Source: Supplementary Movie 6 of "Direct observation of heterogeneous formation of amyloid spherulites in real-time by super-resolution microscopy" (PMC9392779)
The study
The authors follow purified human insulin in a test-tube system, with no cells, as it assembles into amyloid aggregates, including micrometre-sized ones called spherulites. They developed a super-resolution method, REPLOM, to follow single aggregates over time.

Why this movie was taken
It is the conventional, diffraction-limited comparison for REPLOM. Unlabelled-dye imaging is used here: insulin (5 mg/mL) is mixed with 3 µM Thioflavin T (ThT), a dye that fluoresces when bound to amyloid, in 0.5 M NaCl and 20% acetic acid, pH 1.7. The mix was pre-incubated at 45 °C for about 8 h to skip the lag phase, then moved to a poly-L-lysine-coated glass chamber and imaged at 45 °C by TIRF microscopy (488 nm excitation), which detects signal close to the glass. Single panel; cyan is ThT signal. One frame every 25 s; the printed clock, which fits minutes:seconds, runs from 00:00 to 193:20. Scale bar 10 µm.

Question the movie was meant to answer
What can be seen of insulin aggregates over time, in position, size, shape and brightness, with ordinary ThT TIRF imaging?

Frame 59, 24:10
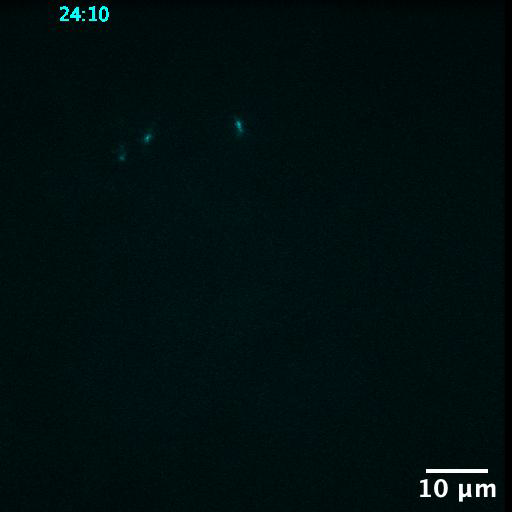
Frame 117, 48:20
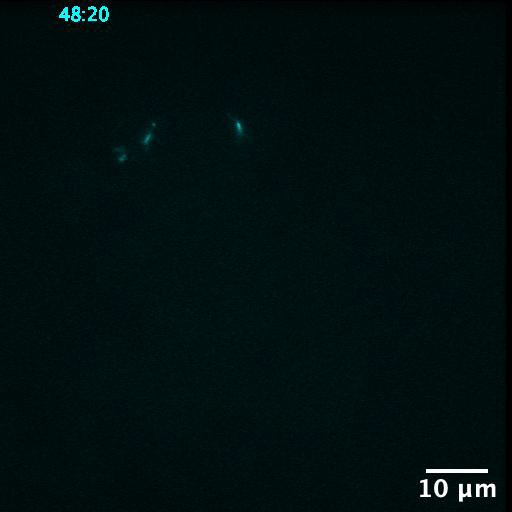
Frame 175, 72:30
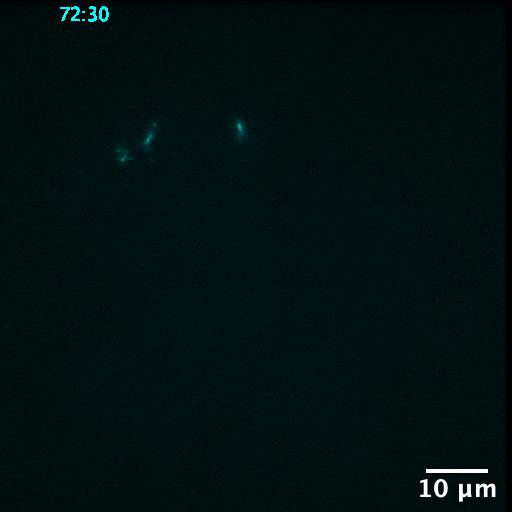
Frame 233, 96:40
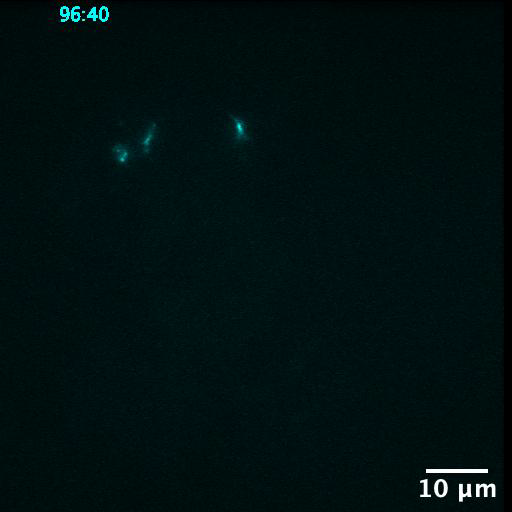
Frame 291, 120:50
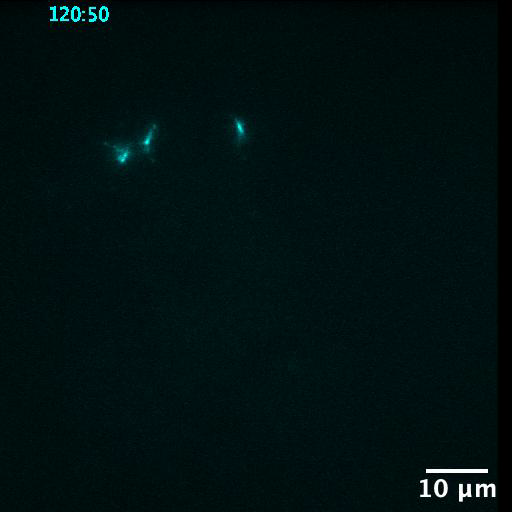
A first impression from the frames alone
One-sided fan growth from a seed that stays at the edge, not the centre, of the aggregate. Seen: the compact ThT spot sends a dim extension to one side from about 5 min. It then becomes a lobed patch, a fan and finally a V. The bright base lies at the apex of the fan, near the original spot, while distinct arms open only on the opposite side. Known: a classical spherulite grows in many directions around its core. Inference: the nucleus may expose growth-competent fibril ends or branching surfaces on one face only, or one face may be blocked by the glass. Anisotropic growth in the same mixture would be a route to micrometre aggregates distinct from isotropic spherulites. TIRF cannot see fibrils rising into solution, so the anisotropy is established only near the glass.

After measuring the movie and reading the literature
Insulin clump fans out from one side
One tiny insulin amyloid spot on glass grew mostly towards one side, so its starting spot stayed near the edge of the visible fan for about 2.5 hours; the source paper already reports this as anisotropic (one-ended) spherulite growth.

Amyloid spherulites are usually drawn as balls that grow evenly from a core. The first reader saw one insulin aggregate fan out to a single side, leaving its starting spot at the edge. The pixels agree, for that aggregate. After a small drift shared by all three spots, the seed stays put. Signal to its north rises above background by frames 7-12, within five minutes, while the south is still at background at frame 91. At frame 60 the aggregate reaches 2.2 µm north and 0.6 µm south. A contour tied to its own peak brightness gives about 2.0 and 0.5-0.65 µm from frame 176 to 291, so the result does not depend on one threshold.

The count is small and mixed. Of three aggregates, the left grows north, the right grows south, and the middle is roughly centred on its seed. Opposite directions in one field argue against a shared optical cause. Other evidence pulls the other way. The seed's offset falls with time at fixed thresholds, a smooth haze spreads to the south and southwest, and the last frames saturate. The haze may be growth above the thin TIRF layer, or merely glow. Northern signal also rises in some steps larger than the noise, so an occasional landing particle cannot be ruled out.

In the paper's other movies, two of three anisotropic real-time recordings look one-ended: Movie 3 by shape and measurement, Movie 7 mainly by eye. Movie 9 branches at both ends. The isotropic Movie 4 has a smaller shift than Movie 3, but overlaps with Movie 7.

The source paper already makes this its central claim. It describes a preferential direction, takes the dense core as the apparent nucleation point and suggests uneven secondary nucleation on the aggregate surface. Fig. 3b shows it over time, Fig. 5b draws a fan from one end only, and Supplementary Fig. 11a shows another. Anisotropic forms are 62% at 45 °C. Unequal lobes in solution-grown samples suggest that glass is not the only cause. A later paper reports the two pathways again.

So what is seen is real: one-sided growth near the glass. The broad inference of a distinct anisotropic route is the paper's own. Its cause here, a competent face or a face blocked by glass, is untested. What remains new is only the angular measurement of one aggregate in ordinary ThT TIRF.

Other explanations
1. TIRF slice of a tilted, two-lobed or rounder spherulite: for, shallow field, S/SW haze, falling offset; against, sharp arms on one side only, and solution-grown asymmetric forms in the paper. About 20-25%; can coexist. 2. Drift: excluded, common 0.4 µm shift ending by about frame 121. 3. Particles landing beside the seed: for, lobes are patchy, N-wedge ten-frame steps reach 7.1-8.4 against a within-block sd of 2.1, with small dips, and the referees noted sudden deposition in other recordings; against, the rise is otherwise spread over all 30 blocks from 3.8 to 75.9. About 10-15% as a contributor. 4. Shared optical or scatter direction: left goes north, right goes south from frame 1 (about 280 degrees), so a shared direction does not explain the arms; it may add to the haze. Below 5%. 5. Shading by the neighbour: it lies to the NE, and growth includes N, NW and NE; unlikely.

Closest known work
Nearest: PMC9392779 (source, opened): same protein, mixture and geometry in super-resolution, with a one-ended scheme; left as new is only the angular measurement of one ThT aggregate. PMC12079458 (opened at passages): insulin spherulites again grow anisotropically or isotropically by REPLOM; differs in ligands and labelled imaging. PMC7331819 (not opened, abstract opening only): fan-like sectors in a polymer spherulite; different material. Searches 30-32, 35, 36 gave nothing closer.

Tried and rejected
Gaussian fits at mis-guessed coordinates, replaced by sub-pixel peaks. NE/E extents from frame 234 at bg+12, which include the neighbour. Final-frame shape, saturated. Movie 9 offsets of 1.7 at frames 16-31, from a few early mask pixels; REPLOM offsets use an early mask centroid, not a true nucleus. Haze as proof of growth above the field. Clean exclusion of particle landing, since steps exceed the noise.

